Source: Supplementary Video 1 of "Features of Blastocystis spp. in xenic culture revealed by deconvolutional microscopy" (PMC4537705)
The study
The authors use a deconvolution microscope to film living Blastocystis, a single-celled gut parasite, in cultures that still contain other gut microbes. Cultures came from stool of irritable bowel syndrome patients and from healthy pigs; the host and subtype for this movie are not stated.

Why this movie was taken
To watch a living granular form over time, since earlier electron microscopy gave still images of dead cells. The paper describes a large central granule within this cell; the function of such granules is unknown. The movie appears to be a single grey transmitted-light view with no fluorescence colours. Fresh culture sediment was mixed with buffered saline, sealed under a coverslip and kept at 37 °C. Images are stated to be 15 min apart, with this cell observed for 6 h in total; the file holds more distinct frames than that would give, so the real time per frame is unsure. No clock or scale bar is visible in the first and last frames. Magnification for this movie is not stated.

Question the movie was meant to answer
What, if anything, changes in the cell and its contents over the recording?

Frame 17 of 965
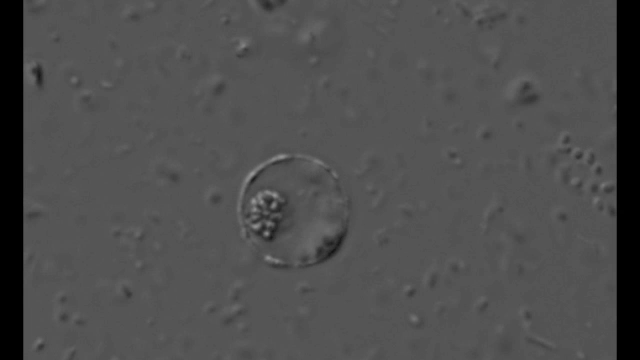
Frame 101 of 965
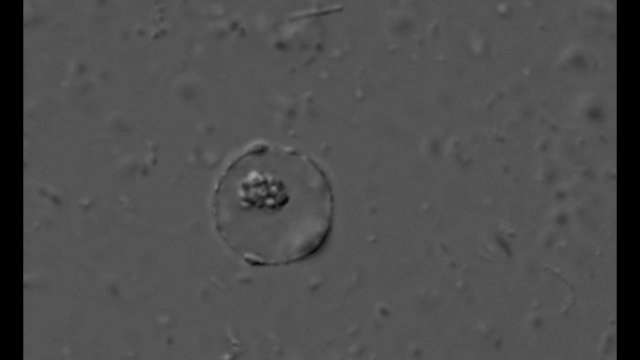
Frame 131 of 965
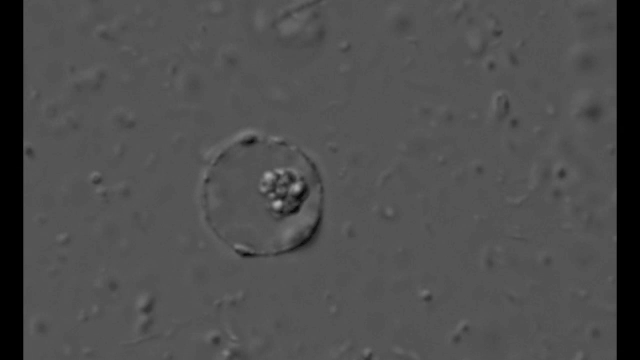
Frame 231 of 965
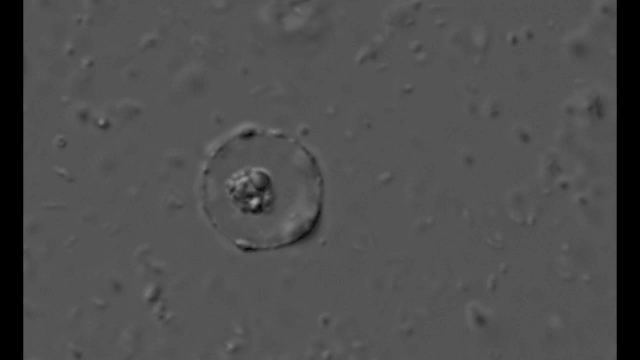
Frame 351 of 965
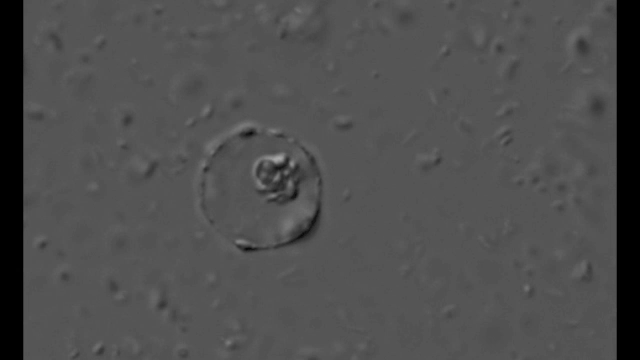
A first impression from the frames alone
The cluster stays almost always in the same focal plane as the rim, suggesting a flattened cell or confinement to a plane. Seen: the cluster ranges from the centre nearly to the rim (17, 131, 604, 741, 906), yet its granules are sharp in almost every frame along with the rim. Inference: a body free in a round vacuole should often leave the rim's focal plane, and one resting on the floor of a sphere should stay near the centre. Wide lateral range with little defocus fits a cell flattened between glass surfaces, with the cluster in a shallow space. That would also favour flattening over osmotic swelling for the early widening. Large depth of field, refocusing on the cluster or deconvolution could mimic this.

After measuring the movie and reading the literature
Wandering granule cluster rarely leaves the focal plane
In the one Blastocystis cell filmed, a clump of granules wanders almost to the edge yet stays largely sharp, which points to little vertical room inside the cell, although single-plane images cannot show whether the cell is squashed by the glass.

No z-stack or side view exists, so the height of this cell was never measured; what follows concerns one cell.

A clump of granules roams inside its clear vacuole. The first reader noticed that it stays sharp wherever it goes, and proposed that the cell is flattened.

The observation holds, with a limit. Over 169 distinct images the clump's centre lies 2 to 27 px from the cell centre and its edge reaches the rim. At the main threshold 0 of 169 images fall below half the usual sharp area, while a 2 px blur cuts the score more than tenfold. Stricter thresholds give 6 and 20 of 169. Rim focus is steady and does not follow the clump. Frames 1 to about 100 are the exception, because focus is still settling.

Does this mean little vertical room? Counting poor images does not settle it: with a focal depth of 0.4 um a free clump in a sphere should give about 18-38 of 169, but at 1 um and the fitted reach it gives only one or two, and the clump is itself 4-5 um thick in an 11.7 um cell. A second test is steadier. A sphere offers most depth at its centre, so sharpness should vary two to three times more there. It varies equally near the centre and further out. This speaks against a freely explored sphere, unless focal depth is around 1.5 um; the objective is not stated. Images nearest the centre are slightly less sharp, which a curved floor would also give.

The position histogram, suggested as the deciding test, is uninformative: disc, sphere and weak floor tie. The early widening cannot be used either, since it coincides with focus settling.

That the glass causes the confinement is inference. In Supplementary Video 4, one measured cell doubles its radius and loses its shading, as a flattening cell would; the paper describes size increase and slide dehydration. None of the three other movies contains a comparable clump.

The paper reports the motion, allowing for Brownian movement, but not focus or depth. Flattening is known to hold cell contents in the focal plane, and sandwich mounts to compress specimens. What remains new is one Blastocystis cell, useful mainly as a caution against reading widening as growth. A single z-stack would settle it.

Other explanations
(1) Near-round cell with a cluster so thick that the focal plane nearly always cuts it, plus a deep focal range: about 25%. For: cluster about 4-5 um in an 11.7 um cell; at focal depth 10 px and reach 27 px only about 1% poor images are predicted; strict thresholds show up to 20 of 169 poor images. Against: equal spread in inner and outer halves; at the reach expected from cell size (34 px) positions fit poorly (-577.8). (2) Cluster kept near a lower face or tethered, in a rounder cell: about 10%. For: a weak floor fits positions as well as a disc, and the 31 images within 10 px of the centre are slightly less sharp (mean area 1347 against 1423-1532 further out), as a floor predicts. Against: full-size floors fit worse (best about -552), and images at the centre still keep most of their sharp area. (3) Refocusing, stacking or deconvolution hiding depth: about 5%. For: Methods mention cross sections and the text cell tracking. Against: rim steady to 1.7% and independent of the cluster; bacteria and debris stay blurred. (4) Early widening as flattening against swelling: undecided. Fitted radius rises from about 51-57 to 59 px over frames 11-51, exactly while focus settles; the first reader's use of it for flattening is not supported.

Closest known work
PMC2873278, Live cell flattening (passages opened), is nearest: it states that flattening cells to quasi two-dimensional geometries keeps them in the focal plane; same principle, used deliberately on Dictyostelium. Left as new: only this one Blastocystis cell and the measurement of its cluster. PMC4537705 (source, whole text): same cell and moving cluster; no depth or focus analysis. PMC2789762, hanging-drop Drosophila mounting (passages): sandwich mounts compress specimens; different organism. PMC4664278, Blastocystis imaging flow cytometry (passages): granular forms and sizes; no internal motion in the passages read. PMC4966910, granular forms under metronidazole (passages): granule types; the movement words found nothing. Searches found no paper on depth confinement of a cluster in Blastocystis.

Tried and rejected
Threshold relative to the brightest granule collapsed onto single granules; convex-hull masks took in detached specks; both replaced. KS tests at fixed reach seemed to favour the sphere, but with free reach disc, sphere and floor tie. Debris gradient as a refocusing check was spoiled by passing bacteria; rim used instead. Count of poor images as sole evidence: too threshold dependent, so the inner/outer spread test was added. Video 4 frame-101 fit landed off the cell and was dropped.

